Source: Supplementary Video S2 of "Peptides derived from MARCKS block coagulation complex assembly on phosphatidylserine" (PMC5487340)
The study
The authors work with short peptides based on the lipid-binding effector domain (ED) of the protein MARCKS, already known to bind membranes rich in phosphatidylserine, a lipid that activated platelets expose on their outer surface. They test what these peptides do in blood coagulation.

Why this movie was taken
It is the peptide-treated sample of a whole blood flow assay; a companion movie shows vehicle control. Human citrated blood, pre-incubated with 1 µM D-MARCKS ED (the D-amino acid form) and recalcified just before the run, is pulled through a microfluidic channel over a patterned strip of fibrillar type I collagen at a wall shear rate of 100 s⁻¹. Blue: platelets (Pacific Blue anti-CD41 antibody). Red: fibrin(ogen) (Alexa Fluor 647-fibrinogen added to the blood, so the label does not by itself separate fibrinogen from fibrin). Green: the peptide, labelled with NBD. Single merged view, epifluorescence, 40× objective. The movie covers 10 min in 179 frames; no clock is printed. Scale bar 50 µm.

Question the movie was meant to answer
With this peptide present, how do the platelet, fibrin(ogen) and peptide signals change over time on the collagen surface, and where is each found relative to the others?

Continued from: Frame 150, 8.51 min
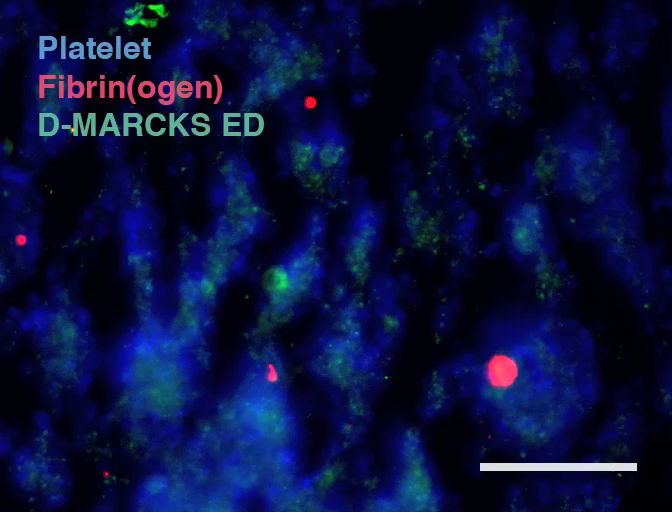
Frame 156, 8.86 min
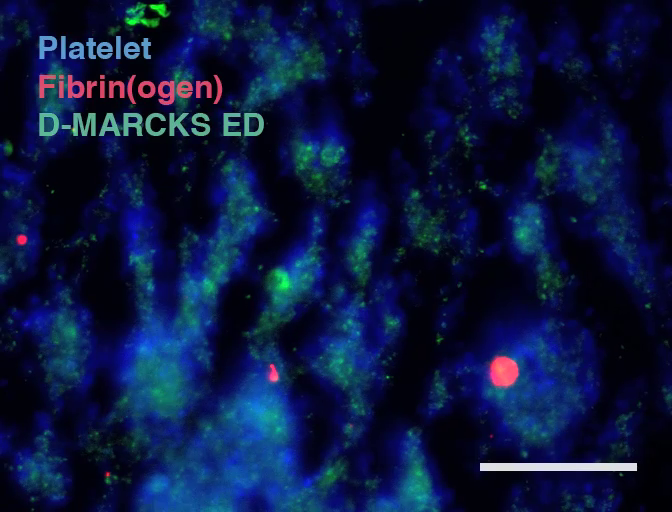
Peptide keeps accumulating on platelet membrane already exposed to it, so phosphatidylserine exposure is probably deepening within the aggregates as well as reaching their outer parts. Grains become denser along the merged aggregate's arm, in the platelets beside the balloon-like structure and in the upfield patches. The gain is larger at first and smaller by the end, taking the peptide-positive area from about 16% to 25% of the field. Rims and small bright points in the paired rounded patches also become clearer, in keeping with peptide coating swollen platelets and attached vesicles, although a brighter merge or sharper focus could add contrast. The CD41 outlines barely change, and the open lanes hold only isolated peptide specks, so more binding does not require much new platelet recruitment.

The compact fibrin(ogen) body just upfield of the paired patches is gone in the next image. It was therefore present for no more than about half a minute, either passing through or briefly held before flow carried it off. The other bodies remain attached, and no fibrin fibres appear, even among peptide-rich platelets.

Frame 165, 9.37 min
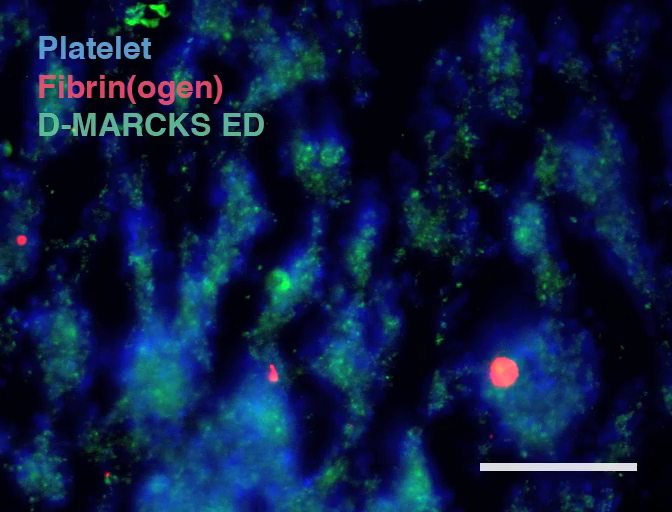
Peptide binding is still rising, but now only modestly, and nearly all of it is on platelets that were already labelled. Grains become slightly denser in the aggregate between the balloon-like structure and the large round fibrin(ogen) body, and in the upfield patches, while CD41 outlines hardly move. Phosphatidylserine exposure is therefore probably still deepening in settled aggregates, with little new recruitment.

In the open lane upfield of the round body, a peptide-positive particle about a micrometre wide, already faintly present close to an existing row of specks, becomes about twice as bright in place. It is probably a microvesicle or membrane fragment snagged on a collagen fibril or membrane strand and still collecting peptide. A peptide aggregate is possible, since no clear CD41 signal marks it.

The balloon and the paired rounded patches keep their rims. The attached fibrin(ogen) bodies stay compact, and no fibres form beside peptide-rich platelets, so membrane labelling and visible fibrin remain uncoupled in this sample. The large round body also gains peptide across its face.

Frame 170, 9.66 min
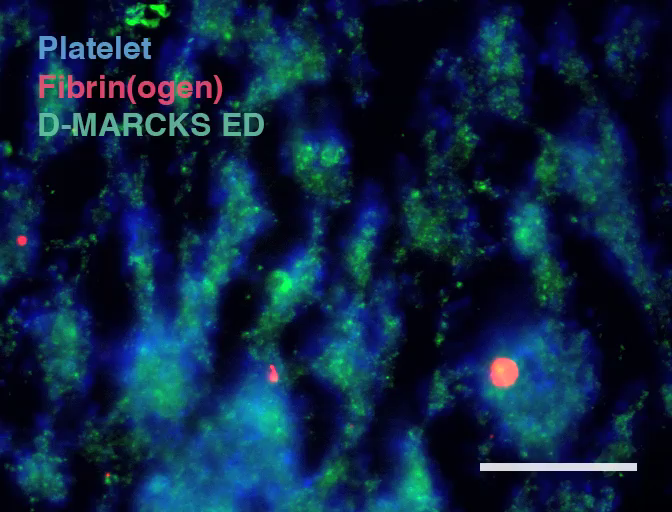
Peptide binding rises again across the platelet aggregates, so phosphatidylserine exposure is probably still deepening late in the run with little new platelet recruitment. Grains thicken in the patches between the paired rounded bodies and the large fibrin(ogen) body, and in the farther upfield aggregates, while CD41 outlines barely move. The peptide-positive area goes from about 29% to 38% of the field in about 17 s, in many separate aggregates at once. In other work, ballooning was synchronised within aggregates, depending on thrombin, but not between them (PMC5459805), so a gain this widespread more likely reflects a gradual rise sampled at intervals than a single switch.

A faint, thin peptide-positive strand now bridges the dark gap between two aggregates upfield of the round body, where a short stub had stood. It may be a membrane tether drawn out by flow, or vesicles caught along a collagen fibril. It carries no distinct fibrin(ogen) signal, which argues against a fibrin fibre.

The balloon stands out less as labelling builds up on the platelets beside it. The fibrin(ogen) bodies stay compact. No fibrin network is detectable on peptide-rich platelets, but attributing that to the peptide needs the vehicle control.

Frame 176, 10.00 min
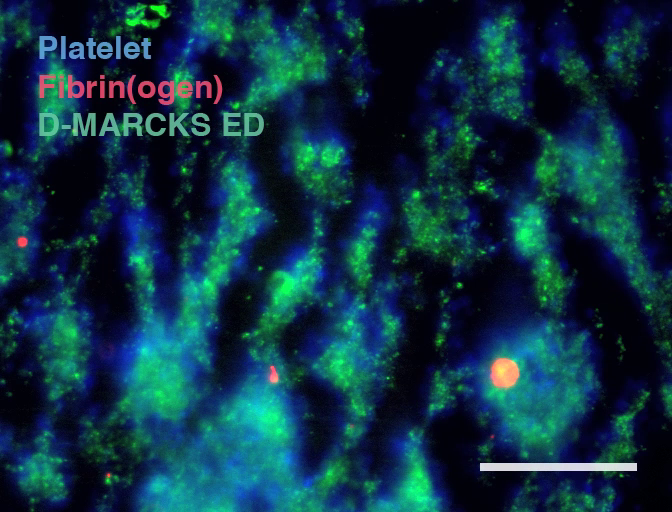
Peptide is still accumulating on the platelet aggregates as the run ends, so phosphatidylserine exposure has probably not reached a plateau. Two similar rises, about 17 s apart, take the peptide-positive area from about 38% to 48% of the field, with some 97% of it on CD41-labelled platelets. Labelling deepens along the merged aggregate's arm, in the upfield patches and around the large fibrin(ogen) body, while CD41 outlines barely change. A few peptide specks become clearer in the open lane beside that body's aggregate, probably snagged microvesicles.

The large round body goes on gaining peptide across its face and stays more strongly labelled than the aggregate beside it. If it is a trapped cell, its membrane is probably binding peptide, although out-of-focus signal from labelled platelets could add to the overlap.

Over ten minutes, platelets aggregated first, peptide then spread across them, and fibrin(ogen) remained in a few compact bodies without visible fibres. This fits peptide shielding procoagulant lipid. The vehicle movie does show fibrin(ogen) label spreading through its platelets from about 6.6 min, so the absence here is a real difference between the two recordings, but one pair of movies cannot establish the cause.

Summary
Flowing blood supplies platelets that adhere to collagen and recruit others. In other work, strongly stimulated platelets then expose phosphatidylserine, on which clotting complexes generate thrombin and hence fibrin.

Here, scattered CD41-labelled platelets (0 min) grew into loose, then merging aggregates by 2.9 min. Platelet-covered area rose fastest from about 5 to 6.9 min and slowed after 7 min, with open lanes persisting. Two peptide flecks, faint from the start, spread steadily into angular sheets around a platelet that settled between them at 2.0 min. On the large aggregates, peptide first appeared at about 4.3 min. It reached several aggregates at 6.3 min and a balloon-like structure at 6.6 min, then spread as grains and diffuse patches over most aggregates, covering about 10% of the field at 8.0 min and 48% at 10 min, still rising. This probably tracks phosphatidylserine exposure on platelets and shed vesicles, although no independent marker confirms it. The field was recorded only about every 17 s, so gradual changes look stepped.

Fibrin(ogen) stayed in a few compact bodies: one present at the start, others appearing from 5.1 min. None grew fibres. Peptide shielding of procoagulant lipid is one possible explanation.

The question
The movie answers the descriptive question clearly for this sample. Platelet signal expands first (to about 7 min). Peptide follows, sparse at 5.71, multifocal at 7.14 and widespread at 10.00 min. It lies on CD41-positive aggregates (97 to 99% of its area after 7 min), leaving the lanes mostly dark apart from specks. Fibrin(ogen) is limited to compact bodies at aggregates or their edges, about 0.5% of the field. The large round body also takes up peptide from about 6.9 min, before and above the aggregate beside it. No fibrin network is visible.

In the vehicle movie, fibrin(ogen) label appears among and between the platelets from about 6.6 min, covers roughly a fifth to a third of the field by 8 min and over 90% by 10 min. The treated sample therefore lacks the fibrin(ogen) accumulation that the control shows while platelets accumulate in both. That supports an inhibitory effect, but this is one movie of each, with unknown display scaling. Epifluorescence cannot resolve overlap in depth, and the label cannot separate fibrinogen from fibrin.

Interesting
1. At 10.00 min, aggregates have peptide-rich interiors and CD41-positive, peptide-poor margins: peptide is about three times stronger 8 µm inside than at the edge, CD41 about twice. In other work, phosphatidylserine exposure begins in the aggregate core (PMC5459805) and is confined to thrombus centres (PMC3562181). The pattern is clear; the cause is uncertain, since thickness and limited peptide penetration could contribute. Confocal imaging with lactadherin and P-selectin markers would test this.

2. Peptide forms rims on a balloon-like structure and on paired rounded patches (6.6 to 8.0 min), spreading sheets at the early flecks and many grains smaller than platelets. Ballooning, procoagulant spreading (PMC6012506) and vesicle shedding are plausible, with moderate confidence; the peptide might itself perturb membranes or aggregate, and NBD brightens in lipid. Lactadherin without peptide, a scrambled NBD-peptide and TMEM16F-deficient platelets would separate these.

3. The large round body shrinks from about 11.6 to 9.9 µm, creeps about 4 µm into the platelet aggregate and gains peptide. A trapped leukocyte or damaged cell exposing membrane would fit better than a fibrinogen clump, with moderate confidence; leukocyte and DNA stains would tell. A similar but smaller ring-shaped body also lodges in the vehicle movie, so such arrivals do not require the peptide.

